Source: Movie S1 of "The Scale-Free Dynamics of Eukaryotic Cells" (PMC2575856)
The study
The authors record signals of energy metabolism over time in baker's yeast and in isolated heart muscle cells, and analyse their timing in both systems.

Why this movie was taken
It shows the natural NAD(P)H signal of one heart muscle cell given a laser flash, with no added fluorophore. The methods describe freshly isolated adult guinea pig ventricular cardiomyocytes, kept at 37°C in Tyrode's solution with glucose. Blue is taken to be NAD(P)H autofluorescence, excited at 740 nm on a two-photon laser scanning microscope; the reduced form fluoresces, so oxidation lowers the signal. The authors say the signal comes mostly from mitochondria, seen as a lattice. Single panel, one cell. The frame interval is not stated and no clock is seen in the first and last frames. The caption gives a 10 µm bar, but none is seen in those two frames. Whether the flash falls within the movie, and where it was aimed, is not stated.

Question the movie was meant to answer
Does the NAD(P)H signal of the cell change over time after a laser flash, and if so, how and in which parts of the cell?

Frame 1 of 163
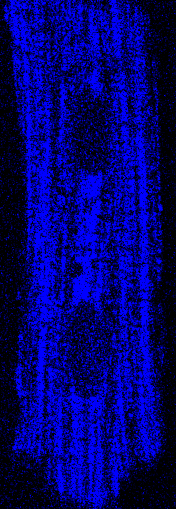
This heart muscle cell keeps its mitochondria in long rows between the contractile myofibrils, where they supply ATP close to the myosin and the calcium pumps that use it. Dehydrogenases load electrons onto NAD⁺, and the respiratory chain takes them off NADH to pump protons, so the mitochondrial NAD(P)H signal reports the balance between supply and use. The signal runs in lengthwise strands along the whole visible cell, with a dense mass along the midline, probably mitochondria packed between two nuclei. The nuclei are most likely the two dim ovals on the axis, which have few photons because they contain no mitochondria.

The experiment asks whether a laser flash disturbs this balance. In other cardiomyocyte work, local light-induced oxidative stress can open inner-membrane channels, depolarise mitochondria and speed NADH oxidation, sometimes spreading through the network as synchronised oscillations.

For now the mitochondria hold a substantial reduced pool at both ends and in the middle, and no patch of the lattice has clearly dropped out as oxidised. The cell is elongated with ordered strands, so it does not look hypercontracted. One frame cannot give the absolute redox level, nor show whether the flash has already come; the brightest strands may be saturated, which could hide small differences.

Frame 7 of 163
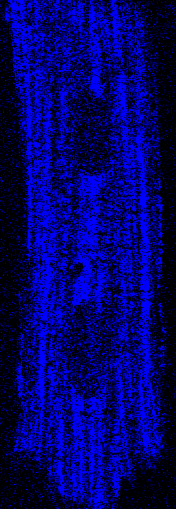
The mitochondria hold their starting redox balance through frame 4 and then begin to oxidise slightly, as if respiration starts to outrun NADH supply. The NAD(P)H signal of the cell is flat over frames 1–4, then falls step by step by about 6% over frames 5–7. The loss is small but larger than the scatter between the first frames, and it is seen in the strands and the midline mass while the probable nuclei do not follow it consistently. No patch drops out and no front crosses the lattice.

The dim axial ovals and the small dark pit beside the midline mass keep their place and outline. That persistence favours structural gaps without mitochondria, probably nuclei and perhaps a lipid droplet or vacuole, over mitochondria that have transiently oxidised. The strands also keep their spacing and the cell its length, so there is no sign of contraction.

A few mitochondria may be depolarising early, or the whole network may be drifting down together; the signal cannot separate these. It also does not show whether the flash has been delivered.

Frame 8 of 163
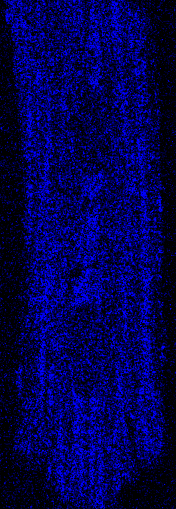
The mitochondria appear to have oxidised much of their NAD(P)H almost together, within a single frame interval. The signal falls along the lengthwise strands and in the midline mass, while the probable nuclei, already dim, lose little, so contrast between mitochondria and their surroundings shrinks. That selectivity favours a mitochondrial change over a uniform loss of excitation. The loss is much the same along the cell, about a quarter of the signal at both ends and in the middle, and no travelling front is resolved.

Probably the inner membranes depolarised across the network: with less proton back-pressure, the respiratory chain would draw electrons from NADH faster than dehydrogenases replace them. The slight decline just before could be the first mitochondria to go. Membrane potential is not measured here, and a sudden rise in ATP demand could also oxidise the pool, although the cell keeps its length and outline, with no visible contraction.

A focus shift or bleaching by the flash could also weaken the strands. Recovery with the same lattice would argue for reversible oxidation over bleaching; the flash itself remains unidentified.

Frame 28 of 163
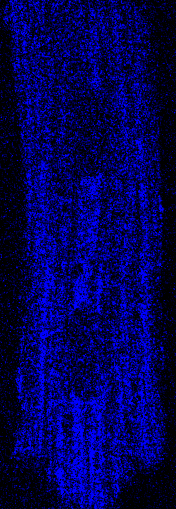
The mitochondria stay oxidised for most of this interval, then rebuild their NAD(P)H pool quickly. The strands fade a little further until about frame 21, creep up by some 7% to frame 27, and rise clearly in frame 28. The same strands and midline mass come back in place while the probable nuclei stay dim, which argues for reversible oxidation and against bleaching as the main cause of the earlier drop.

Soon after the oxidation the cell shortens briefly. In frames 9–10 the tapered tip, the nucleus beside it and the pit move toward the far end by graded amounts, under 1% of the visible length, and are back within a few frames. Depolarised mitochondria may have released calcium to the myofibrils; in mouse myocytes an uncoupler raises cytosolic calcium from mitochondria (PMC3857829). Calcium is not measured here.

Recovery is uneven: mitochondria near the tapered end, and next those in the midline mass, are clearly more reduced, while the opposite end lags. That could be regional timing or a spreading recovery, but no moving front is resolved. Probably the inner membranes repolarised, and restored back-pressure lets dehydrogenases refill NADH. A single fall and rise does not yet establish an oscillation.

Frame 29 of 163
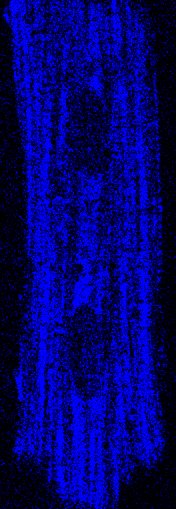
The mitochondria that lagged now refill their NAD(P)H pool within one frame, so the whole network is again largely reduced. The gain is greatest around the probable nucleus farther from the tapered end: separate strands reappear beside it, while its interior stays dim. Mitochondria near the tapered end, already reduced in frame 28, change much less.

This completes the recovery and weakens focus tilt as an explanation for the lag. Repolarisation could have passed along the cell from the tapered end, but if each frame is scanned lengthwise from the lagging end, a nearly simultaneous recovery during frame 28 would look the same. The lag I described earlier is therefore not good evidence for a spreading wave.

The switch is much faster than the low phase that preceded it. That suggests coupled mitochondria crossing a threshold, probably as leak channels close together, rather than each slowly rebuilding its NADH alone. One cycle still does not show periodicity.

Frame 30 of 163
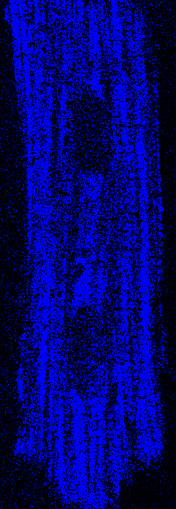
The mitochondria finish refilling and now hold the reduced state, so NADH supply and respiratory-chain oxidation are roughly matched again. At the end farther from the taper the signal still gains about a tenth, the last of the refilling there, while the rest of the cell has levelled off. Between the two probable nuclei it slips by about 3%, too little to call a new oxidation.

The refilling thus levels off in most of the cell instead of climbing on at the pace of the previous frame, as expected if restored proton back-pressure slows the respiratory chain until it balances the dehydrogenases; membrane potential is still not measured. The strands at both ends are now slightly brighter than at the start of the movie, a modest overshoot such as a rested, repolarised chain might give, though saturation hides its true size. The midline mass is the exception: it recovers only part of its starting signal, so its mitochondria may have stayed partly oxidised, or the optical section may have moved a little.

The cell keeps its length and strand spacing, so the return to the reduced state brings no visible contraction. One frame cannot show whether this balance is stable.

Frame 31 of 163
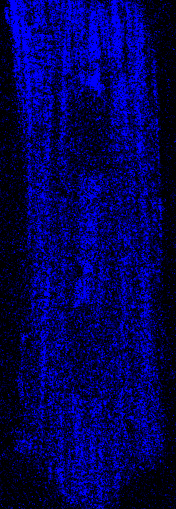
The mitochondria oxidise their NAD(P)H again, so the balance regained by frame 30 was short-lived. The signal drops within one frame along the strands of the tapered half and around its probable nucleus, where separate strands largely dissolve into scattered photons. It falls less in the midline mass, while the opposite end stays reduced. The cell keeps its length, so contraction does not explain the loss.

Probably the inner membranes depolarised again as leak channels reopened, letting the respiratory chain drain NADH faster than dehydrogenases refill it. A second fall after only about three reduced frames makes repeated switching more likely than one disturbance with simple recovery, but the long low phase and brief high phase do not yet establish a regular rhythm.

The tapered end changes first here, as it did in the recovery. Mitochondria there may lead both transitions, but a scan starting at the opposite end would give the same pattern each time, catching that end before a nearly simultaneous switch.

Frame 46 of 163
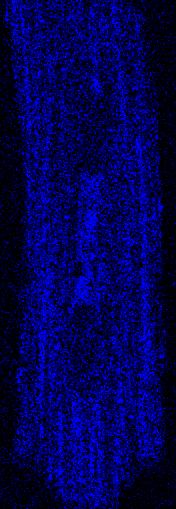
The mitochondria finish the second oxidation within two frames and then hold a low state for the rest of the interval. The end still reduced in frame 31 has lost most of its NAD(P)H signal by frame 32: its strands and the bright patch beside its probable nucleus fade to scattered photons, while the nucleus, already dim, changes little. So the whole visible network oxidised, one end slightly later, which fits either a fast wave or a scan catching the switch midway.

The cell shortens slightly again just after this fall: in frames 33–34 the tapered tip and neighbouring landmarks move inward by under 1% of the visible length and then return. A second shortening soon after a second oxidation suggests that the two are linked, with mitochondria acting first.

After a dip around frames 38–39 the signal ends about 5% higher at frame 46, in the tapered half more than at the far end. This is far weaker than the abrupt recovery at frames 28–29, but it exceeds the noise and may be slow NADH refilling while most leak channels remain open. One correction: the cell runs out of the imaged area, so only displacement between internal landmarks and the tip can report its length.

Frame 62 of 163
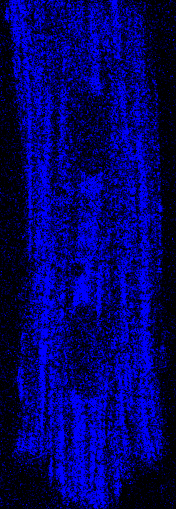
The mitochondria refill their NAD(P)H pool a second time, after a long oxidised phase that again ends abruptly. The strands stay faint through frame 60, gain a little in frame 61, mostly near the taper, and by frame 62 stand out sharply at both ends and beside the midline mass, while the probable nuclei stay dim. The same lattice reappearing after a second fall makes repeated reversible redox switching the best reading. The slow rise seen to frame 46 continues only weakly before the jump, by a percent or two.

Probably leak channels closed across the network and the inner membranes repolarised. In models from other cardiomyocyte work, superoxide opens an inner-membrane anion channel and the balance of its production and scavenging sets the cycle (PMC2813265), which would explain a long wait and a fast switch; neither is measured here.

This low phase lasted roughly 30 frames against about 20 for the first, so the cycle is not strictly regular. The taper is ahead by a frame again, as at frame 28, but a scan running toward the taper would give the same order.

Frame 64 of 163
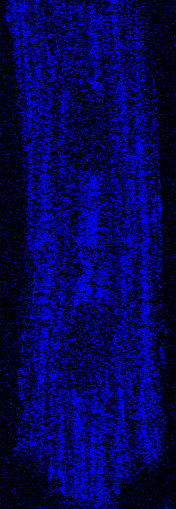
The mitochondria oxidise their NAD(P)H a third time, ending another brief reduced phase. In frame 63 the network is still reduced, and strands around the probable nucleus farther from the tapered end even gain some signal, completing the refilling. By frame 64 the strands have weakened along the whole visible cell, including that end, while the midline mass and some lateral strands keep more signal. The spacing of nuclei and midline mass is unchanged, so contraction does not explain the loss.

The end that stayed reduced in frame 31 now falls with the rest. This weakens a slow wave always led by the tapered end and favours a nearly simultaneous switch, caught midway through a scan last time.

Both reduced phases after a recovery lasted only a few frames, against some 20 to 30 for the oxidised ones. Probably the refilled, repolarised respiratory chain again makes enough reactive oxygen to reopen leak channels, which would make the reduced state self-limiting; neither is measured here.

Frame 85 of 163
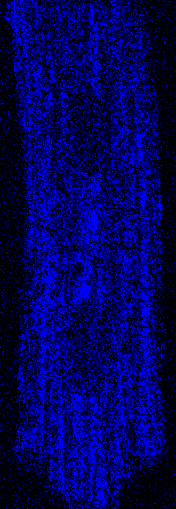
The mitochondria stay in their third oxidised phase, but the NAD(P)H pool creeps upward instead of holding level. The strands remain faint and flicker from frame to frame, while the cell's mean signal rises steadily by about 7% to frame 85, and this floor is clearly higher than in the first two low phases. The rise is strongest in the strands, but the probable nuclei brighten a little too. So part of it is probably mitochondria that oxidise less completely, or a growing share that does not switch, and part may be non-mitochondrial fluorescence, for example a product of repeated laser exposure. Either way, it argues against cumulative bleaching.

The cell shortens slightly once more just after the fall, in frames 65–67, by under 1% of its visible length, and lengthens again by frame 69. This is the third time that a brief shortening follows an oxidation, so a coupling from mitochondria to myofibrils is becoming likely; calcium is not measured.

By frame 85 mitochondria in the tapered half look slightly more reduced than at the far end. The gain follows the gradual trend and is far smaller than either abrupt recovery, so leak channels probably remain open across most of the network.

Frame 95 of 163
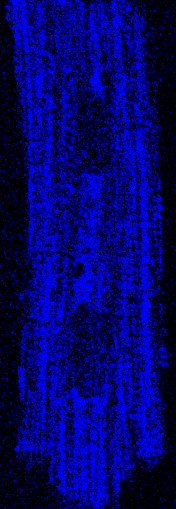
The mitochondria refill their NAD(P)H pool a third time, again abruptly: after creeping up by only a few percent through frame 93, the network gains in frame 94, and by frame 95 the strands stand out along the whole visible cell while the probable nuclei stay dim. The slight lead near the taper at frame 85 did not itself grow into this recovery.

The third low phase therefore lasted about 30 frames, like the second, and the three recoveries are roughly 33 frames apart. This now supports a fairly regular oscillation after a shorter first cycle, probably paced by slow clearing of reactive oxygen until leak channels close together and the membranes repolarise; neither is measured here. The jump is much smaller than before, about 14% from the raised floor against 33% and 48% at the two earlier recoveries, so the swing is shrinking, mainly because oxidation has become less deep.

One patch of the midline mass, on the side away from the taper, stays bright throughout the oxidised phase and looks weaker once the strands recover. Mitochondria there may be out of step with the network, though a small focus shift could also explain it.

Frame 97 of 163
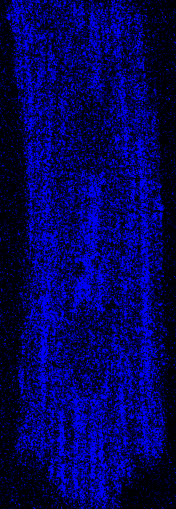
The mitochondria oxidise their NAD(P)H a fourth time, ending another brief reduced phase. In frame 96 the fall has already begun: strands between the probable nuclei and toward the taper weaken, while those around the nucleus farther from the taper are at their sharpest. By frame 97 those strands also break up into scattered photons, with the midline mass and one lateral strand keeping more signal, as in frame 64. The far end again changes last, as it did in the recoveries, so a scan that reaches the far end first and catches the switch midway explains the order well. In other flashed heart cells the mitochondria that depolarised last were the first to repolarise (PMC2813265), which is not the order seen here.

The last three falls come about 33 frames apart (31, 64, 97), so the oscillation looks well paced after its shorter first cycle. Probably the refilled respiratory chain again makes enough reactive oxygen to reopen leak channels within two or three frames, while slow scavenging sets the long wait; neither is measured here.

The small dark pit beside the midline mass stays visible through the switch, so a large focus shift is not needed to explain the loss.

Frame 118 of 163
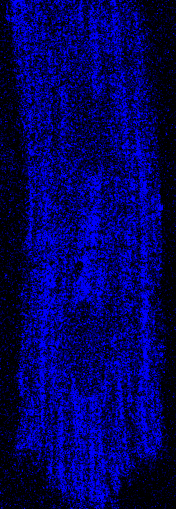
The mitochondria stay in their fourth oxidised phase for at least 20 frames, with the NAD(P)H pool again creeping upward. The strands remain faint and flicker, but beneath the flicker the cell's signal climbs by about 7% from frame 99 to 118, on a floor already well above the first low phase. As before, the strands gain most and the probable nuclei a little, so shallower oxidation and some non-mitochondrial fluorescence could both contribute. If slow scavenging of reactive oxygen sets the length of this wait, it may show here as a gradual partial refilling before the switch.

The cell shortens again just after the fall. In frames 99–102 the tapered tip and the nucleus beside it move toward the far end by up to 1% of the visible length, the pit by less, and they have nearly returned by frame 105. The same order, oxidation first and shortening two or three frames later, has now followed all four falls. A brief calcium rise is the likeliest cause, but it is not measured.

If the roughly 33-frame rhythm holds, the next abrupt recovery should come near frame 128, which will test whether the oscillation is regular.

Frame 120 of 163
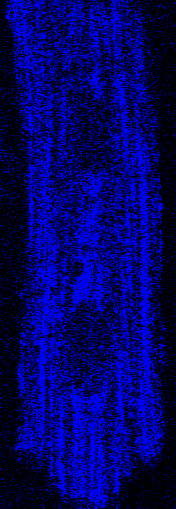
The mitochondria appear to refill their NAD(P)H pool a fourth time, again abruptly. The strands are still faint in frame 119, then by frame 120 they stand out along both flanks, through the tapered end and beside both probable nuclei, which stay dim. Unlike the slow creep before it, the gain comes within one frame and reaches both halves of the cell, so I favour a real switch, though the next frames must confirm it.

If it holds, this low phase lasted about 23 frames, and the recovery came some eight frames before the one I predicted near frame 128, so the rhythm is less regular than I suggested. Probably leak channels closed earlier this time, as reactive oxygen reached the closing threshold sooner; neither is measured here.

The midline patch between the nuclei weakens as the strands sharpen, as it did at the previous recovery. Its mitochondria may be out of step, but a small shift of the optical section accompanying each switch could do the same.

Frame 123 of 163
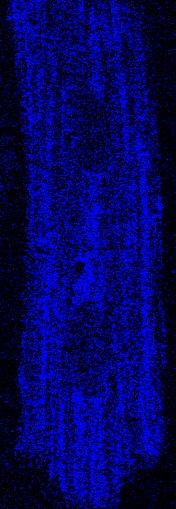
The mitochondria complete their fourth refilling and then oxidise a fifth time. The recovery suggested at frame 120 is confirmed in frame 121, when strands sharpen along both flanks and at both ends while the probable nuclei stay dim. By frame 123 the signal has fallen along the whole visible cell, with one lateral strand and part of the midline mass keeping more.

Frame 122 looks intermediate: strands between the nuclei and toward the taper already weaken, while the far end stays sharp, as in frame 31. Mitochondria there may oxidise last, but a scan catching the switch midway could again explain it.

The reduced phase again lasts only about three frames, although the preceding oxidised phase was shorter. The wait therefore seems to vary more than the brief reduced state, and the falls are now 23, 33, 33 and 26 frames apart. Probably the re-energised chain quickly makes enough reactive oxygen to reopen leak channels, while the time to closure varies; neither is measured here.

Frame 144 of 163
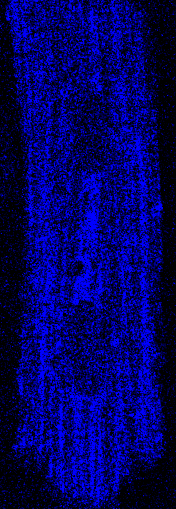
The cell visibly shortens and relaxes early in its fifth oxidised phase. From frame 124 the tapered tip draws inward, reaching about 1.4% of the visible length in frames 125–126. The pit follows by less and the far end hardly moves, and most of the length is regained by frame 130. The lengthwise repeat of the mitochondrial bands, which follows the sarcomeres, tightens by about 1%, which supports real shortening over drift. It is the largest shortening so far and again comes two or three frames after the oxidation, so the myofibrils probably respond to the mitochondria. Calcium released from depolarised mitochondria, or a change in ATP, could act; neither is measured.

The mitochondria stay oxidised for about 20 frames, with no brief recovery in between. The signal regains a few percent as the cell relaxes, then creeps slowly to frame 144, on the highest floor yet.

The midline mass keeps more signal than its surroundings, with the pit beside it. Besides mitochondria out of step, lipofuscin could contribute: this autofluorescent pigment accumulates in ageing heart cells (PMC11938141). It cannot be the only source, because the mass lost about a third of its signal at the first oxidation.

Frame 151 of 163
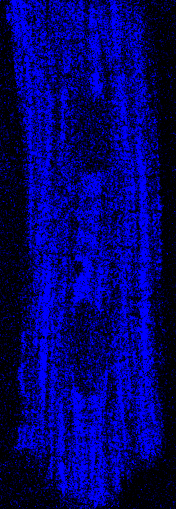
The mitochondria refill their NAD(P)H pool a fifth time, again abruptly after a long oxidised phase. The strands gain only slightly through frame 149. In frame 150 they strengthen along the flanks and in the tapered half, and by frame 151 they are also sharp around the probable nucleus at the far end, while both nuclei stay dim. The far end again lags by a frame, as in frames 28–29, but a scan catching the switch midway still explains that as well as a wave from the taper.

This low phase lasted about 27 frames, and the recoveries are now roughly 33, 33, 26 and 30 frames apart: sustained oscillation with a variable wait. The peak is close to the earlier ones, which argues against cumulative bleaching or loss of the capacity to rebuild NADH. The swing, however, is only about 10% above the raised floor, against 48% at the first recovery, so fewer mitochondria may be taking part or each may oxidise less deeply. Probably leak channels closed together and the membranes repolarised; neither is measured here.

The midline mass thins again between frames 150 and 151, though the pit remains visible, so a focus shift large enough to lose it is not required.

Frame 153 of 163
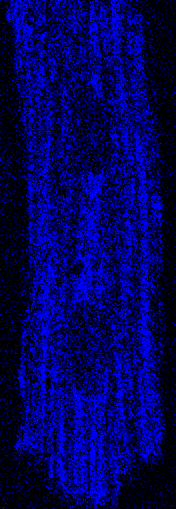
The mitochondria oxidise their NAD(P)H a sixth time, ending a reduced phase that again lasted only about three frames. In frame 152 strands along the flanks between the probable nuclei already weaken while both ends stay fairly sharp. By frame 153 the loss has extended to both ends: strands beside the probable nucleus far from the taper break up, and those in the taper weaken by a similar step. The middle going first is not what a scan along the cell would give for a single simultaneous switch, so the mitochondria between the nuclei may have led this time.

Falls are now 23, 33, 33, 26 and 30 frames apart. The reduced state keeps its brevity while the wait varies, which again fits a re-energised chain that quickly reopens leak channels, probably through reactive oxygen; neither is measured here.

The midline mass nearly holds its signal as the flanks beside it dim, with the pit still visible. This favours a partly non-redox source such as lipofuscin, or mitochondria out of step, over a large focus shift. The nuclei keep their spacing, so no contraction is seen yet.

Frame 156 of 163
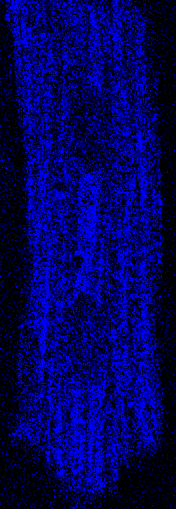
The cell shortens clearly while its mitochondria settle into another oxidised phase. The tapered tip and the shoulder beside it draw inward from frame 154, by about 3% of the visible length at frame 156; the nucleus beside the taper, the pit and the midline mass follow by progressively less, and the far end moves least. This graded displacement is not whole-cell drift. The lengthwise repeat of the mitochondrial bands also tightens, by 1 to 2%, as expected if the sarcomeres shorten, although some tilt of the optical section could add to it.

The oxidation itself was complete first. Following the moving tissue, strands in the taper had already dropped in frame 153 and change little afterwards, so their apparent fading here is displacement.

This is the same sequence as after the earlier falls, but about twice as strong as the last and the strongest so far. The myofibrils therefore probably respond to mitochondrial depolarisation. Released calcium could activate crossbridges, or ATP could fall: in other guinea pig work, depolarised mitochondria turn from making ATP to consuming it (PMC7077512). Neither is measured here. Earlier flash experiments on quiescent guinea pig cells reported no evident sarcomere shortening (PMC2813265), so this cell may carry more calcium.

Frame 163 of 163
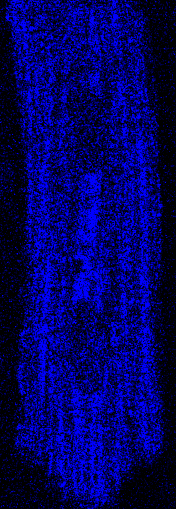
The mitochondria stay in their sixth oxidised phase to the end of the movie, with strands that flicker but show no network-wide refilling. Only about 10 frames have passed since this fall, against earlier waits of 20 to 30, so the missing recovery does not mean the oscillation has stopped.

The cell relaxes meanwhile: the tapered tip and its shoulder move outward again, fastest up to frame 158, the pit and midline mass follow by less, and the far end hardly moves. About three quarters of the shortening is undone by frame 163. Relaxation while the mitochondria remain oxidised makes lasting ATP depletion unlikely, since rigor crossbridges would persist; a transient calcium rise fits better, but is not measured. Signal regained over these frames partly reflects tissue moving back into place, so it is not evidence of refilling.

Overall, the network switched reversibly as a largely coupled unit, with long oxidised and brief reduced phases. Its swing shrank as the oxidised floor rose, while the brief shortening after each oxidation grew in the later cycles. The flash is never identifiable, so the movie alone cannot show that it triggered this.

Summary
Mitochondria lie in rows between the myofibrils. Their NAD(P)H signal reflects the balance between dehydrogenases, which reduce the pool, and the respiratory chain, which oxidises it. The network began reduced, slipped by about 6% over frames 5–7, then oxidised almost together in frame 8. The same lattice refilled abruptly around frames 28–29 and oxidised again from frame 31. Further recoveries came near frames 62, 95, 120–121 and 150–151, and further falls near frames 64, 97, 122–123 and 152–153. The movie ended in the oxidised state. After the first fall, reduced phases lasted about three frames and oxidised phases 20 to 30, so falls were 23 to 33 frames apart. The oxidised floor rose by about a third over the movie while the peaks stayed similar, so each recovery added less: about 48% at the first, 10% at the last. After every fall the cell shortened briefly, by about 1% or less at first and about 3% at the last. Abrupt, reversible switching argues against bleaching and suggests coupled mitochondria crossing a threshold. In other guinea pig cardiomyocytes, superoxide opens an inner-membrane anion channel, the membranes depolarise and NADH and membrane potential oscillate together (PMC2813265). Neither reactive oxygen nor membrane potential was measured here.

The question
The movie answers partly. The mitochondrial NAD(P)H pool clearly changes over time: it falls and recovers repeatedly, as frames 7–8, 28–31, 62–64, 95–97, 120–123 and 150–153 show. The change involves strands along the whole visible cell, while the probable nuclei, already dim, change little and part of the midline mass often keeps its signal. The far end usually switched last, in both falls and recoveries. A scan reaching that end first explains this more simply than a wave, although the middle went first at frame 152. The flash cannot be identified, its target is unknown and no unflashed cell is shown, so the movie cannot establish that the flash caused the oscillation. Without a frame interval, the period in seconds is also unknown; flash-triggered oscillations in such cells typically run near 0.01 Hz (PMC2813265).

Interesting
The brief reduced phase is nearly constant while the oxidised wait varies. Opening and closing of the channels may have separate controls, such as fast reactive oxygen production and slower scavenging. I am confident of the asymmetry, but not of the cause. Membrane potential and reactive oxygen dyes, with altered scavenging, would test it.

The cell shortened two or three frames after each of the six oxidations and relaxed while its mitochondria stayed oxidised; the last two shortenings were the largest, and the sarcomere-spaced mitochondrial bands tightened with them. Oxidation came first, so contraction did not cause it. Calcium from depolarised mitochondria could do this, and relaxation argues against lasting rigor. Confidence is high for the repeated displacement, moderate for true shortening and low for calcium. Calcium imaging with sarcomere tracking and a contraction inhibitor would test it.

The shrinking swing could mean shallower depolarisation, mitochondria dropping out of the coupled network, or fluorescence that builds up under the laser; the nuclei brightened a little too. Part of the midline mass also dimmed at several recoveries. Confidence in the trend is high, in any cause low. Emission spectra, z-stacks and cyanide or FCCP at the end would separate these.

